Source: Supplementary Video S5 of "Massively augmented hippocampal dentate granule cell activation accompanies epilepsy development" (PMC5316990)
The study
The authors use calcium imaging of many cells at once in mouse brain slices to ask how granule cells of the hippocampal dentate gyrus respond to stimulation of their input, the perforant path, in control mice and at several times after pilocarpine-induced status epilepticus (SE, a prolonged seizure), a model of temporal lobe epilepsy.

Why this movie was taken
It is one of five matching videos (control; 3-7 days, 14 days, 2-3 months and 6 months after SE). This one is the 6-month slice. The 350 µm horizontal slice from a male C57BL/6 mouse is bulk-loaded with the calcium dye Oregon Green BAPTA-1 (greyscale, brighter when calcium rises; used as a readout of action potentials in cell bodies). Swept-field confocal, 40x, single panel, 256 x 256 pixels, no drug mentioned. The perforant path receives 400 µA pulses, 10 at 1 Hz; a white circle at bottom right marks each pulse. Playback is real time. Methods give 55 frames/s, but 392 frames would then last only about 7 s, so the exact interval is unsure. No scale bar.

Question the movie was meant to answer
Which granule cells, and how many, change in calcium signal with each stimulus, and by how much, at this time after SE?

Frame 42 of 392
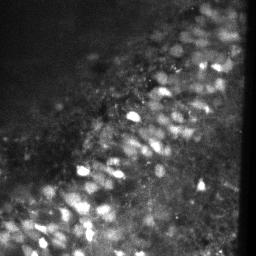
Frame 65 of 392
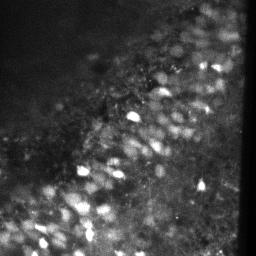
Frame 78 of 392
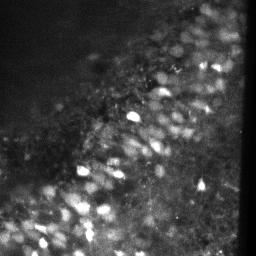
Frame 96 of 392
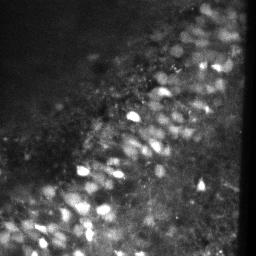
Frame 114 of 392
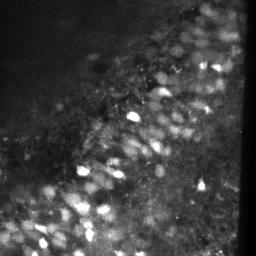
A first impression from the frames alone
About a third of readable granule cells answer each perforant path volley six months after SE, with no build-up or failure over ten pulses. Seen: in the notes' measurements, 18-26 of about 66 unsaturated somata rise by more than 8% with each volley, and matched windows without a pulse never exceed about 3%. Always-responding cells rise as much with the tenth volley as with the first. Measured the same way, the control movie had at most two of about 90 cells per volley and the 14-day movie was also sparse. Known: strong inhibition and negative resting potentials normally keep this recruitment low. Inference: the gate is weak at this late time, and the sparse 14-day slice hints that it does not weaken steadily. Each time point is one slice, so electrode placement, dye loading or depth could also produce the difference.

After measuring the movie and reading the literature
Many granule cells answer each pulse after epilepsy
In one brain slice taken six months after a prolonged seizure, 18 to 24 of 68 readable granule cells brightened clearly with each of ten input pulses, against 1 to 4 of 71 in the control slice, which is the result the movie was published to show.

What cannot be tested here comes first: there is one movie per time point, no second six-month slice, and no drug, so cause and generality rest on the paper.

Granule cells of the dentate gyrus normally ignore most of what arrives along the perforant path. In this slice, six months after status epilepticus, 18-24 of 68 unsaturated cell bodies rise more than 8% with each of ten pulses. Pulse-free windows reach at most 3.2%. The slice does not move and no frames repeat. Mostly the same cells answer: overlap between successive pulses is 0.74, chance 0.19. There is no build-up. 'No failure' is slightly too strong: responders end at 0.92 of their start, with borderline statistics, and 11 cells are intermittent.

By the same rule, 1-4 of 71 control cells and 0-6 of 74 cells at 14 days respond, against 24-33 of 78 at 3-7 days and 32-37 of 68 at 2-3 months. The difference survives subtraction of surrounding light, although full subtraction leaves as few as 8 of 68 on one pulse.

'A third' is not a fixed number. One spike gives about 6.6% in control cells but 10.9% at 2-3 months, so an 8% mark hides control spikes. Counting any response above 3.5% gives 21% in control and 71% at six months. The contrast shrinks from about eleven-fold to about three-fold, but stays.

None of this is new. The paper states it, plots it in Fig. 1c (21% versus 91% at 400 uA), reports the recovery at 14 days and the second collapse, and its video legend points to it. Fig. 1a appears to show this very field, labelled 100 uA; I could not settle that mismatch.

The weak-gate inference is supported by smaller inhibitory currents at 2-3 months, by low-dose picrotoxin in control slices and by partial rescue with glutamine. None of these was shown at six months. Evidence against inhibition alone: kainate-receptor block also lowers recruitment, and miniature inhibitory currents are slightly reduced at 14 days, when recruitment is not different from control. Slices also vary: 2-3-month recruitment is 81% in Fig. 1c but about 38% in Fig. 6b.

The only thing I did not find in print is the course across the train. Responders in the 3-7-day slice sag to 0.79, those in the six-month slice to 0.92 (difference CI 0.04-0.25, 0.01-0.25 after slope correction). With one slice each, this is a lead and not a finding.

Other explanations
1) Cut-off artefact. Mean single-spike signal is 6.6% in control but 10.9% at 2-3 months, so an 8% mark undercounts control spikes. For: control-to-6-month ratio falls from about 11-fold (3 vs 32%) to about 3-fold (21 vs 71%) with 'any pulse >3.5%'. Against: it stays large. Contributes to size 0.85; whole effect 0.03.
2) Out-of-focus light. For: surround rises about 4% per pulse; full subtraction lowers some pulses to 8 of 68. Against: discrete responding and silent somata; control falls to 0-1 of 71 under the same subtraction. Whole cause 0.05.
3) Electrode placement, loading or depth. For: one movie per time point; paper's own values vary (2-3 months at 400 uA: 81% in Fig. 1c, about 38% by eye in Fig. 6b). Against: several slices; normalised input-output curves do not differ up to 2-3 months, though normalised curves do not exclude a difference in absolute input; near-complete recruitment under picrotoxin in all groups. Whole cause of group effect 0.05; changes this slice's exact fraction 0.6.
4) Stronger recurrent excitation from sprouted mossy fibres: partial contributor 0.6.
5) Motion or repeated frames: excluded.

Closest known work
Nearest: PMC5316990 (source, opened): same movie and claim, with more slices and mechanism. Left over: only the pulse-by-pulse course. PMC8920506 (opened by passages): Dravet-model mice, 0.51 vs 0.16 of granule cells at 4 x 400 uA, attributed to excess excitation rather than impaired inhibition; different model, indicator and train. Seen as search abstracts only, not opened: PMC12697386 (perforant-path excitation and inhibition in vivo), PMC4492740 (dentate spikes after pilocarpine SE, rat).

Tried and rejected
First detection included many spots outside the granule band (155 sites, 18% >8%); filtered to 68 and checked with stricter bands. Drop at the tenth pulse in the 2-3-month movie: the rise came 3 frames after the marker and the drop vanished on alignment. Bright cells unresponsive from saturated dye: not so among unsaturated 6-month cells (rho +0.25), but control shows the opposite (-0.40), so brightness may matter there. Movies really being 100 uA recordings: Fig. 1a seems to show the same fields labelled 100 uA, and per-pulse fractions resemble the 100 uA values; 'any pulse >3.5%' fractions (21, 74, 32, 97, 71%) are nearer the 400 uA ones, but 97% carries a 28% noise rate, 71% is below the paper's 91%, and the per-pulse rule is my choice. Not settled; I keep the legend's 400 uA.

